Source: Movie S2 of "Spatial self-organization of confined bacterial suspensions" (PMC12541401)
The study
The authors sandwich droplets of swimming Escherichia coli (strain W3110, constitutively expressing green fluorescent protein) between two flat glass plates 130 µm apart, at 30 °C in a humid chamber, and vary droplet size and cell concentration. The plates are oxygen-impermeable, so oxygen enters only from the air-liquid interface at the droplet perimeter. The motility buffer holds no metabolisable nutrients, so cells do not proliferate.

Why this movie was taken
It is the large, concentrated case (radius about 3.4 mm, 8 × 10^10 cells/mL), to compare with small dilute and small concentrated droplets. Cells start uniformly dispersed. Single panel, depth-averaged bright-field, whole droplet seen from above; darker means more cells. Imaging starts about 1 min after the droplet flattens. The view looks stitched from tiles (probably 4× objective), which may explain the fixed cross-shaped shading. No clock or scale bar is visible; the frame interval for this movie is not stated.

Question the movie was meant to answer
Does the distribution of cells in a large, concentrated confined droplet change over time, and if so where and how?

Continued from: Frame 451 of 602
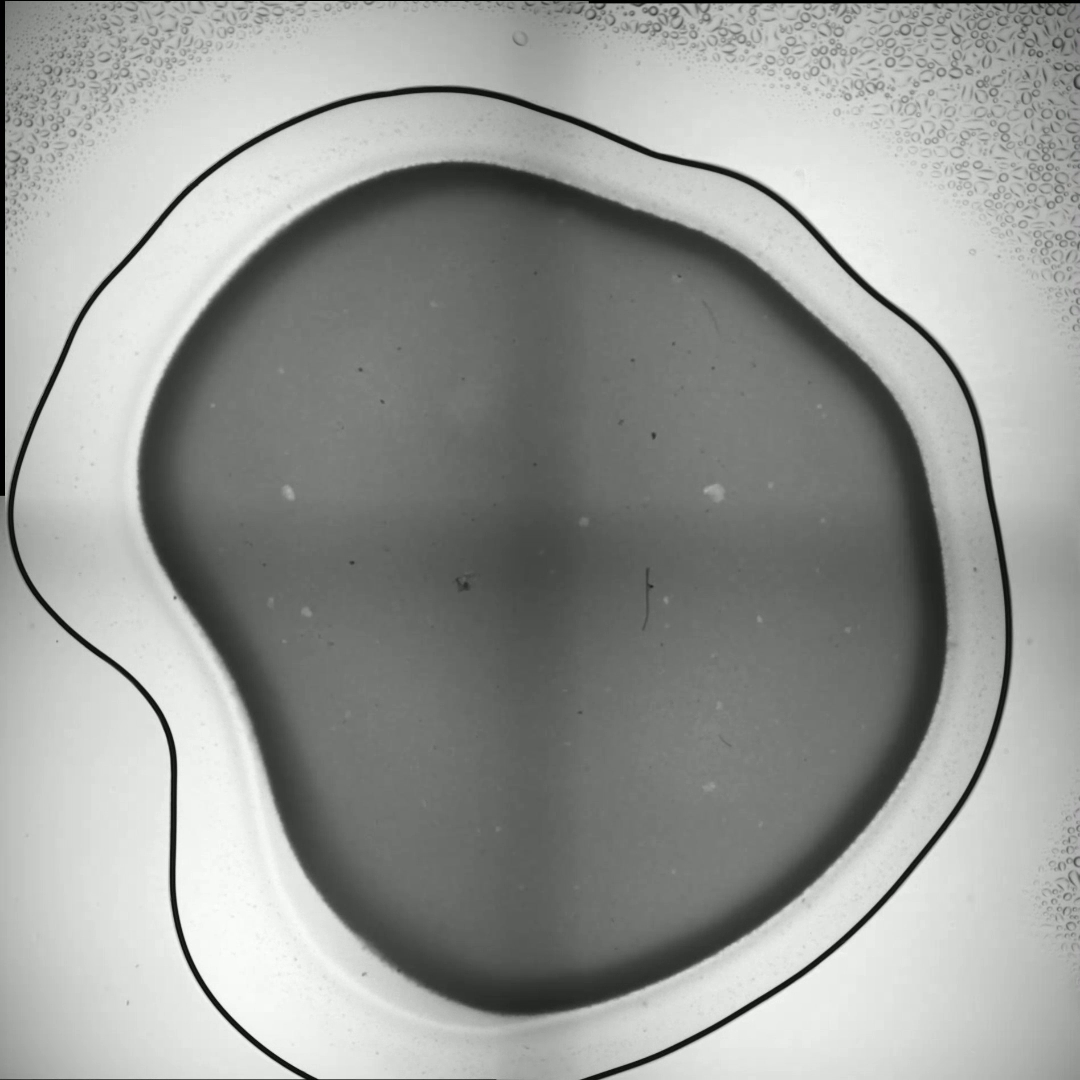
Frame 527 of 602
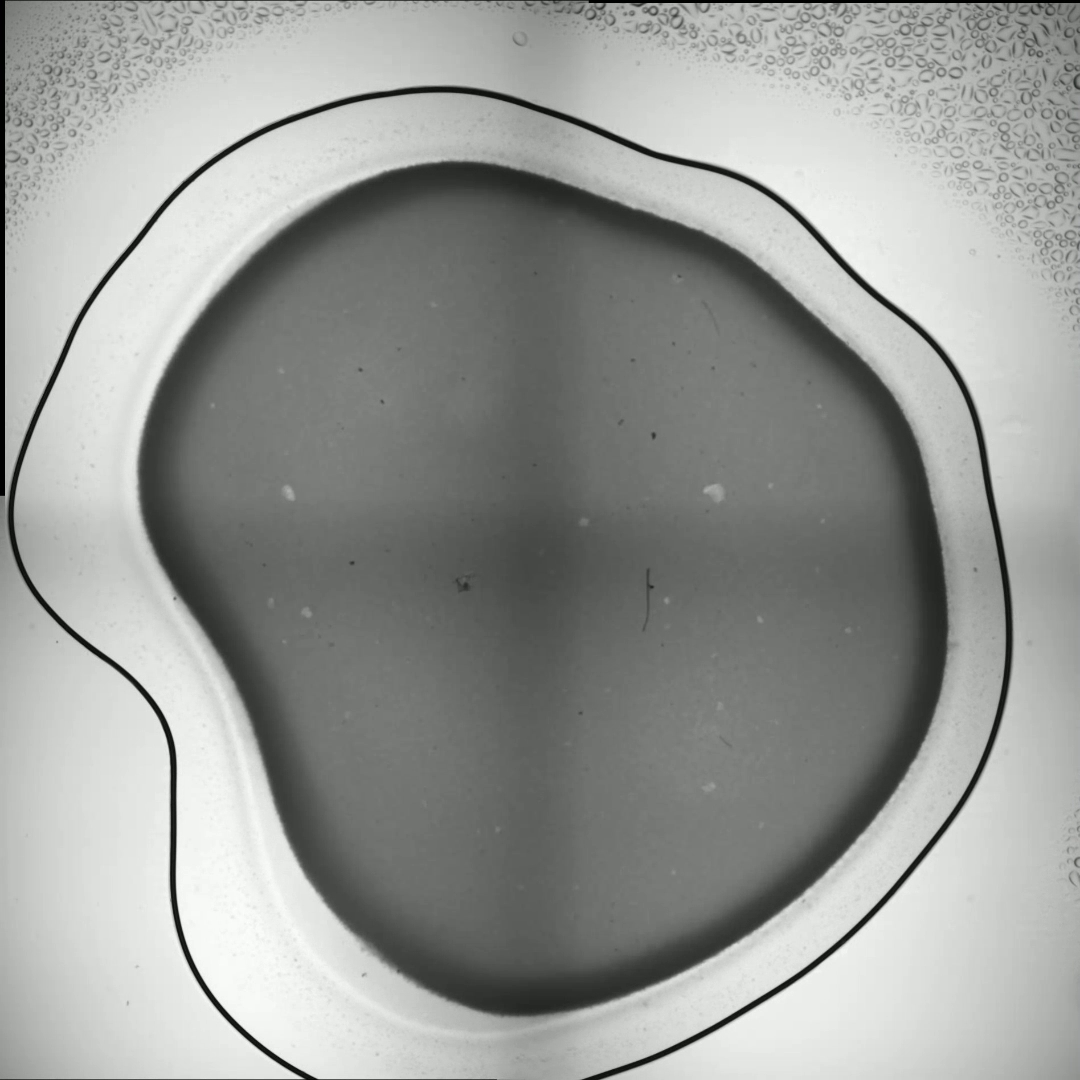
The cells of the belt and interior remain almost fixed, but the layer just outside the old oxygen front is still moving outward. Along the lower-left face, the cell-poor line lies another 30-50 µm farther from the belt, up to 0.3 mm out. At the upper-left face it has moved to about 75 µm. At the lower right a thinner line persists close to the belt without advancing. The rim on the right has meanwhile begun to darken very slightly, the first hint of cells returning to it.

The air edge spread only slightly at the upper left and hardly at all at the lower left, so a concurrent retreat of the air cannot explain the whole shift. Probably some cells leak out of the belt, and their respiration moves the oxygen limit outward, where approaching rim swimmers slow or gather. If the line marks that limit, failing respiration as reserves run down is unlikely to be driving the change, since that should let oxygen deeper. Aerotaxis remains possible.

Condensate beads at the lower right have retreated further, so vapour uptake probably continues slowly.

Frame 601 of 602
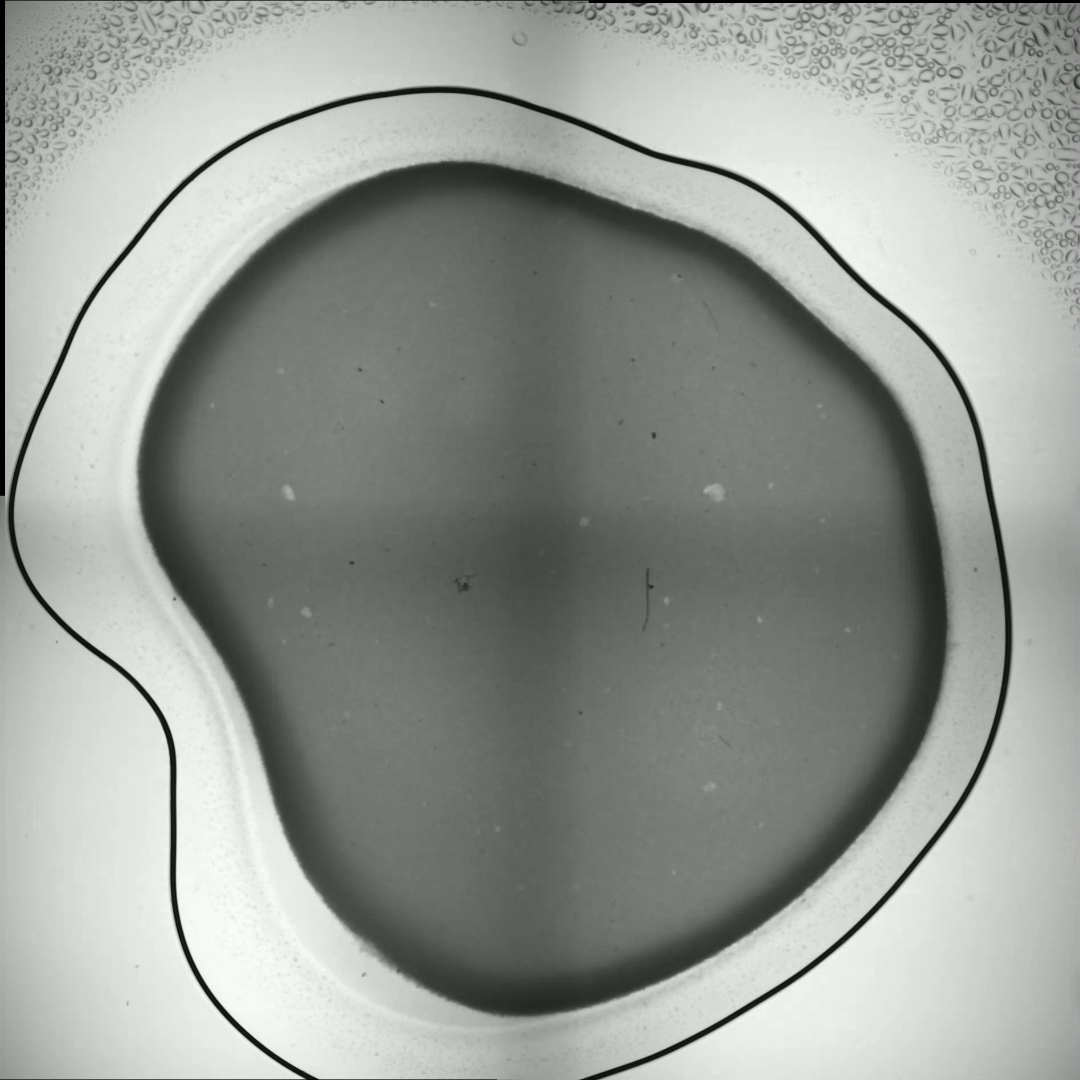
The cells keep their arrangement of sparse rim, dense belt and nearly even interior, but the rim has started to refill. On the right it has darkened by about 3-4% since the last note while the clear background has not, so cells are probably leaking back from the belt, whose contrast has slipped slightly. The belt's border and the droplet edge show no clear displacement, leaving the rim over twice as wide at the lower left as on the right. Crowded, oxygen-starved cells behind the border therefore still barely move, though individual swimming is not resolved.

Along the lower-left and upper-left faces the cell-poor line has shifted outward by a further 25-30 µm, more slowly than before, to as much as 0.33 mm from the belt. The thin line at the lower right has faded into the darkening rim. More swimmers in the rim would use more oxygen, so both changes fit my idea that escaping cells push the oxygen limit outward; aerotactic gathering remains possible.

The last condensate beads at the lower right have disappeared, so vapour transfer, probably to the salty buffer, continues without noticeable spreading.

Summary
Dense *E. coli* probably consume oxygen faster than it diffuses in from the air, leaving an aerated rim around a starved interior. Rim cells keep swimming, cross the oxygen limit, lose proton-motive force and slow; they return less readily than they arrive, so they accumulate there. Oxygen and swimming were not measured here. In companion movies of small concentrated droplets, an oxygen probe shows oxygen falling across the rim to the border, and rim cells swim while core cells stay put.

About 1 min after flattening (frame 1), cells were nearly uniform, with a thin cell-poor line 0.2-0.25 mm inside the edge. By frames 5-29 the rim had paled and a denser belt formed at its inner border. Through frame 115 the belt darkened and narrowed to about 0.2 mm at half depth while the border receded ever more slowly at the top and right, probably because fewer respiring rim cells let oxygen reach deeper. The rim cleared until about frame 299. The left edge spread on without the belt, leaving a rim up to 1.1 mm wide at the lower left against 0.46 mm on the right. From about frame 190 a cell-poor line separated from the belt's lower-left face and moved outward to 0.33 mm. After about frame 500 the rim darkened slightly. Clock times are unavailable.

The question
Yes: the distribution changes strongly, starting at the periphery. Cells leave the rim and build a dense belt at its inner border all around the droplet, while the deep interior stays nearly uniform. Frames 1, 5 and 11 show the separation begin, 29 and 115 the belt's growth, and 223-601 a belt and border that persist while the rim beside them is remodelled. Without growth, paling outside and darkening inside support inward net transport; droplet spreading may add to the paling but does not explain the belt. The interior also paled evenly, by about a quarter in transmitted light, mostly before frame 55. This is too uniform for loss to the rim and probably reflects settling or optics, so brightness is not an exact cell count.

The movie answers clearly whether and where, but only partly how. Oxygen-dependent motility is the best fit. Size matters: in the companion small concentrated droplet the dark core keeps shrinking and finally disperses, whereas here it persists to the end.

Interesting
1. A cell-poor line leaves the belt's left faces, appearing from about frame 190 and still moving at 601, with a greyer strip opening behind it. A thin counterpart appears at the lower right around frames 413-561. The line resembles the one in frame 1, so it may mark a new oxygen limit farther out, set by respiring cells leaking from the belt; the rim's late darkening supports this. Moderate confidence; aerotaxis is possible. Test with oxygen imaging, single-cell tracking and an *aer tsr* mutant.

2. The belt's border stays put while the left edge spreads, so the rim can be over twice as wide on one side. The belt may be a trapped population whose position records earlier oxygen supply. Moderate confidence; vapour uptake by the buffer complicates it. Test by preventing condensation, or by raising and then restoring external oxygen.

3. The bubble's deep wake fades over hundreds of frames with little widening, whereas its later streak on the belt's inner flank fills by about frame 115. Residual motility may decline with depth. Low to moderate confidence; the belt grew across the streak, the interior's general paling affects the wake, and flows may matter. Test by photobleaching GFP at several depths, with a non-motile *motA* control.

